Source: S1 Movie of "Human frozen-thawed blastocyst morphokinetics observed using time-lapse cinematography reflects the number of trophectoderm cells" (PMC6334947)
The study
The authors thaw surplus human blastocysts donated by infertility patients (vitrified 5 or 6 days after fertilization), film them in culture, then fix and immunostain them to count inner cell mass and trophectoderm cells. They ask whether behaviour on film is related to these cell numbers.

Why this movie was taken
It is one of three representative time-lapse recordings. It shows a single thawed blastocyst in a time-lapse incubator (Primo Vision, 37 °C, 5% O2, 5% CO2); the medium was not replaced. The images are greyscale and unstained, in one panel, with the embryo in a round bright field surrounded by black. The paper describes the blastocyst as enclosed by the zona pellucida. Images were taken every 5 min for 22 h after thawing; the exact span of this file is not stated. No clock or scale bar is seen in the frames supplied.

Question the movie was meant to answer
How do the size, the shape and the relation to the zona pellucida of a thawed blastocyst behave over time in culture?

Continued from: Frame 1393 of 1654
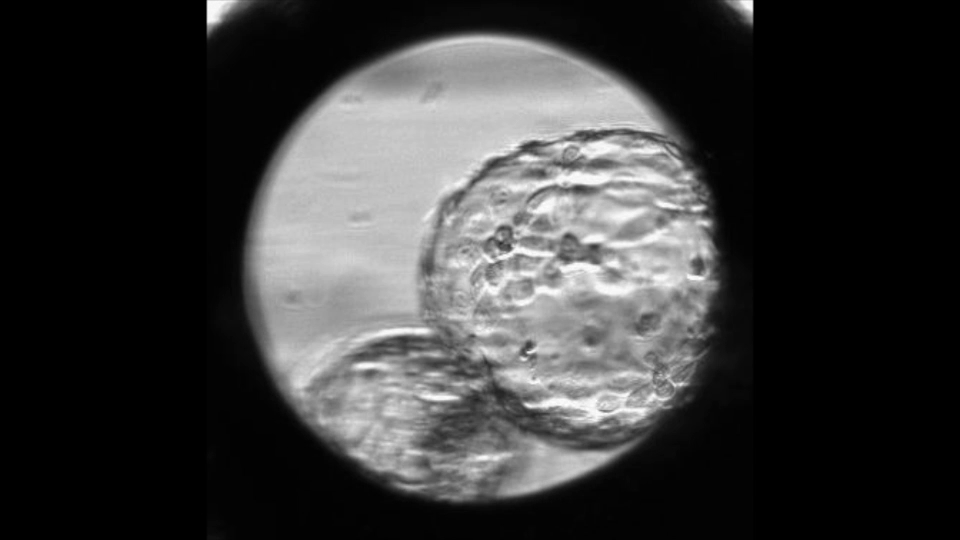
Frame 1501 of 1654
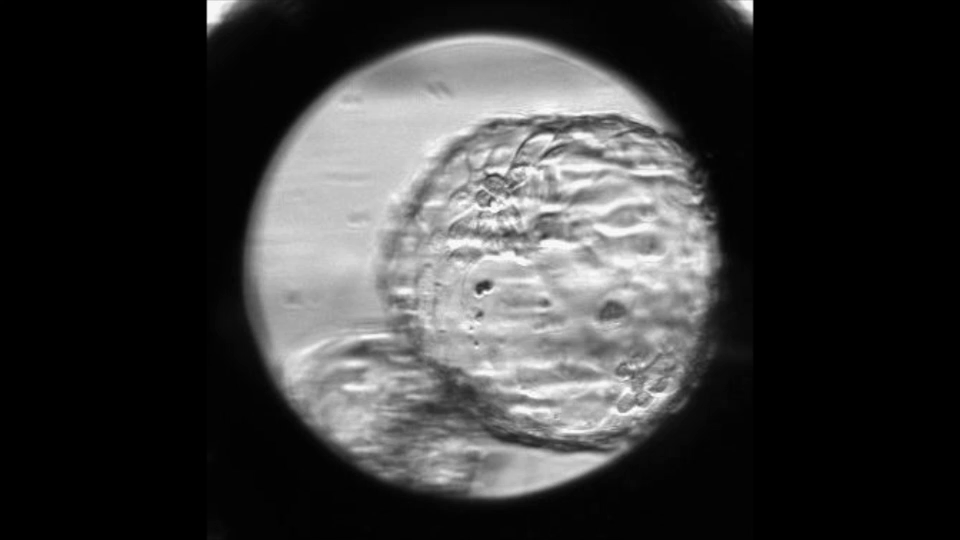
The herniated trophectoderm refills steadily after its sixth loss, so its junctions have resealed and ion pumping continues. It gains nearly a tenth in average diameter, roughly 30% in volume, recovering most of the lost fluid without another collapse. Growth is greatest toward the open side of the well, where the rim bows outward, while the far side stays against the wall. As before, the swelling pushes the zona-enclosed body aside, leaving too little in view to judge whether it supplies fluid.

The sheet appears to expand unevenly. Compact dark bodies on its lower wall move apart from a cell cluster farther along and away from the neck, and the wall between them looks thin and clear, while cells above stay rounded and crowded. Local stretch or fresh trophectoderm drawn through the breach could explain this, though rolling probably contributes. Strands converging on the crowded cells may be tension lines or folds.

Dark, granular material still borders the neck inside the zona, probably inner cell mass, so complete hatching is not evident.

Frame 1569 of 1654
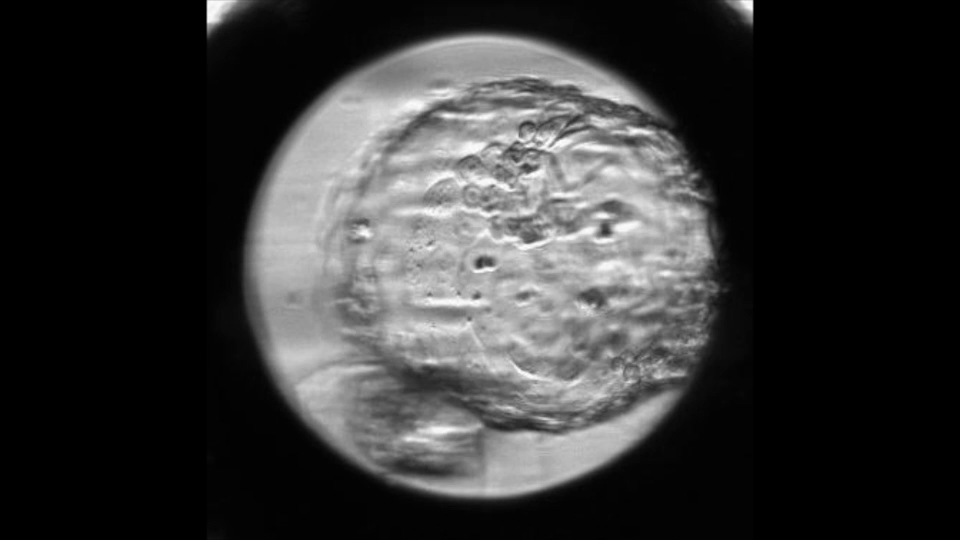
The herniated trophectoderm swells past its size before the sixth collapse, gaining roughly 10% in average diameter, or about 30% in volume. Growth is slow at first, then clearly faster late in the interval, when the free rim bows toward the open side of the well and becomes thinner. The epithelium therefore still holds pressure.

Pumping alone would not readily explain the acceleration. At the same time, the zona-enclosed body looks smaller, and a pale, nearly textureless zone separates its outer contour from darker contents. Trophectoderm may be pulling off the zona as fluid and cells pass into the hernia, which would be real progress in hatching, but tilt, defocus and overlap could produce a similar view.

On the hernia's wall, a compact group of rounded cells spreads into a looser chain of more visible cells, probably by stretching, rolling or refocusing rather than division. The neck and inner cell mass cannot be resolved, and the body still abuts the hernia, so complete hatching is not shown.

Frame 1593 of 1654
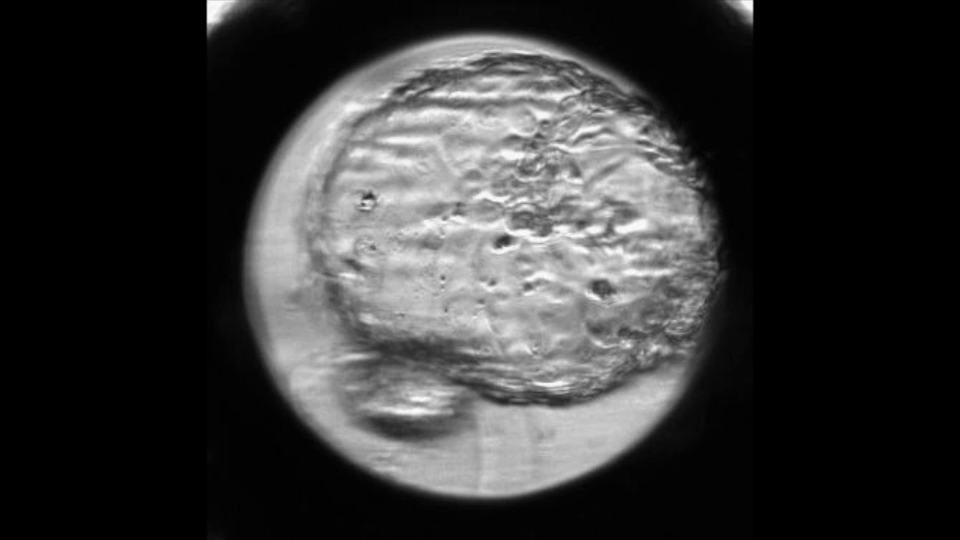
The embryo now seems to be drawing out of the zona. The contents of the zona-enclosed body shrink steadily toward the junction, to roughly two thirds of their earlier visible area, leaving pale, nearly empty space behind them. Faint curved lines stay almost fixed in that space and are probably the zona itself, left in place as the embryo withdraws. This strengthens the earlier suggestion that trophectoderm was pulling off the zona, although the body's defocus and possible tilt leave some doubt.

The hernia widens by roughly 5%, mainly toward the open side of the well, while its other dimension hardly changes. Its modest gain could come from fluid leaving the body, from pumping, or from both. The whole hernia also moves away from the zona, and its wall cells shift unevenly, so it is partly rolling as well as stretching.

Dark material still abuts the hernia, but whether it is inner cell mass or trophectoderm is unclear. The neck is hidden, so hatching appears advanced rather than complete.

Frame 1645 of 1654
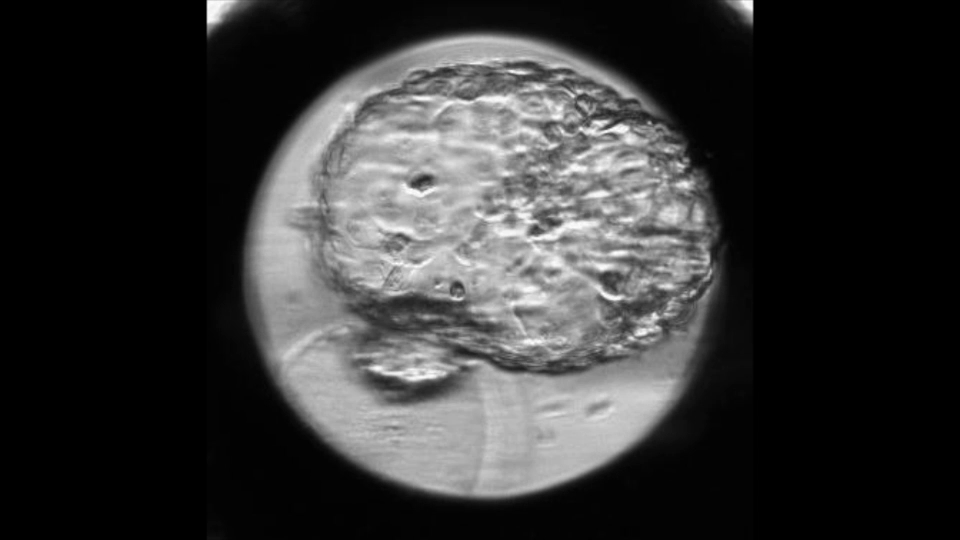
The hatching embryo enters a seventh cycle of loss: its large outer part deflates while more of the embryo seems to leave the zona. It holds nearly steady at first, drops abruptly midway, then shrinks slowly, losing roughly 7% in average diameter, or about a fifth of its volume. The trophectoderm rim thickens and its cells dome outward, as expected when tension falls.

The remnant beyond the junction shrinks as well, by roughly a third in visible area, so backflow into it cannot explain the loss. A leak to the medium, perhaps driven by contraction, fits better. The remnant follows the retreating hernia while the curved lines of the probable zona stay put and become sharper, strengthening the view that the embryo is withdrawing from its shell.

A dense band darkens just inside the hernia beside the junction. It may be inner cell mass arriving or bunched trophectoderm; without staining, neither is proven. Some material still lies beyond the junction, so complete hatching is not shown.

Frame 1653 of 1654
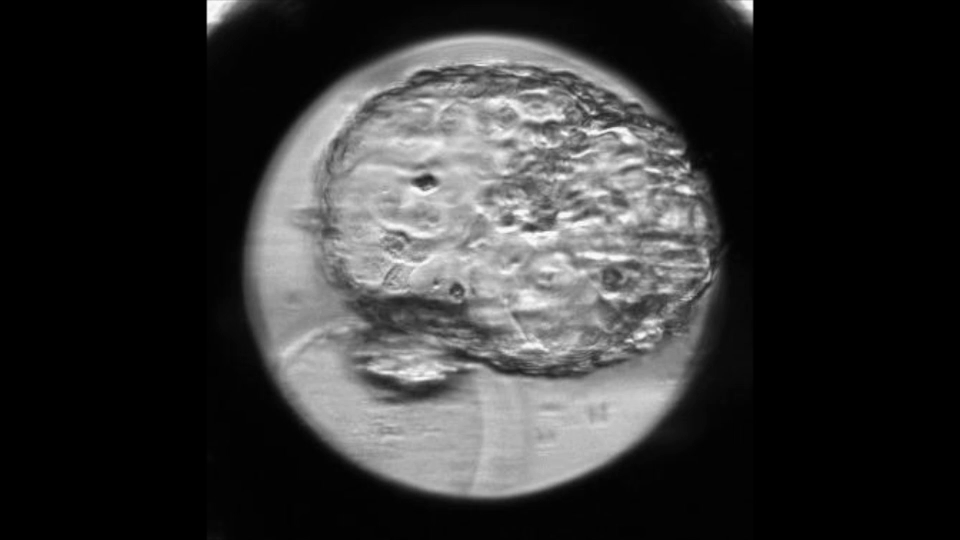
The embryo's seventh loss of fluid has levelled off: its outer part keeps about the same size, with neither renewed collapse nor clear refilling. The trophectoderm rim stays thick and domed, so the sheet remains slack, and this short interval cannot show whether pumping will refill the cavity as it did after earlier losses.

The wall cells still rearrange a little. An oblique crease that ran between the dark cell cluster and a separate dark body disappears, the cluster looks more compact, and several neighbours now appear as rounded cells with paler borders. The sheet is probably relaxing as tension lines fade, although slight rolling or refocusing could also reveal these cells.

The remnant beyond the junction hardly changes, so withdrawal from the probable zona has slowed or paused. The dense band beside the junction remains unidentified. The movie therefore ends with the blastocyst mostly outside its shell, still apparently attached to material there, so complete hatching is not shown.

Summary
The thawed blastocyst swells because trophectoderm cells seal together and draw fluid inward; from other work, Na+/K+-ATPase, aquaporins and tight junctions do this. Times are frame numbers; the picture changes once every 6 frames, so at one image per 5 min, 100 frames are about 1.4 h and the file spans about 23 h.

The shrunken embryo (frame 1) refilled and met the zona by frame 129 (about 1.8 h). Trophectoderm then herniated through a narrow breach from about frame 145 (2 h), while the inner cell mass stayed inside. The hernia had a small early dip (frame 181), largely collapsed and refilled by frame 381, and fell and recovered repeatedly afterwards (losses seen by frames 549, 973, 1185 and 1393). Between losses it grew, becoming wider than the zona-enclosed body by frame 745 (about 10 h). Refilling shows that the sheet resealed and kept transporting fluid. From frames 1569 to 1645 (about 22–23 h), the remaining contents appeared to withdraw from the zona. A seventh loss began before frame 1645, and no refilling followed by the end.

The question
The movie answers the question partly. Size rose through slow filling interrupted by seven faster, partial losses; six were followed by recovery, and the last remained unrecovered (frames 1645–1653). Shape changed from a compact, scalloped mass (frame 1) to two lobes with a tight waist (frame 433), then to one dominant outer lobe (frames 1501–1653). The embryo started free within the zona, filled it by frame 129, herniated soon afterwards and was apparently mostly outside at the end. Overlap, defocus and the well edge obscure the neck, total volume and inner cell mass exit, so complete hatching is not shown. One embryo cannot link behaviour to cell numbers.

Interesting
1. The hernia lost volume quickly and refilled slowly, without matching swelling of the body where both were visible (frames 381 and 973). Junctions may open under tension, or trophectoderm may contract. In mouse blastocysts hatching as a figure of eight, nearly 85% showed collapse of the outer part and none of the part inside the zona (PMC5383253), so the zona may brace the inner part. I am confident of the cycles but not their cause; dextran tracers with myosin inhibition in donated or mouse embryos could separate leakage from contraction.

2. The blastocyst herniated as soon as it filled the zona, when debris stuck to the zona had spread only about 5–10% apart (frame 127). Such modest stretching, with thinning, suggests that a pre-existing weak point or laboratory opening guided escape; from mouse work, small zona holes favour figure-of-eight hatching (PMC5383253). I am moderately sure of the stretch, less of the cause; treatment records and comparison of opened with intact zonae would help.

3. Compact dark bodies persisted on the outer part (frames 1185–1653) while it kept refilling. They could be dying or excluded cells that an otherwise working epithelium tolerates. Confidence is low; viability dye, caspase and lineage staining with three-dimensional imaging would test this.

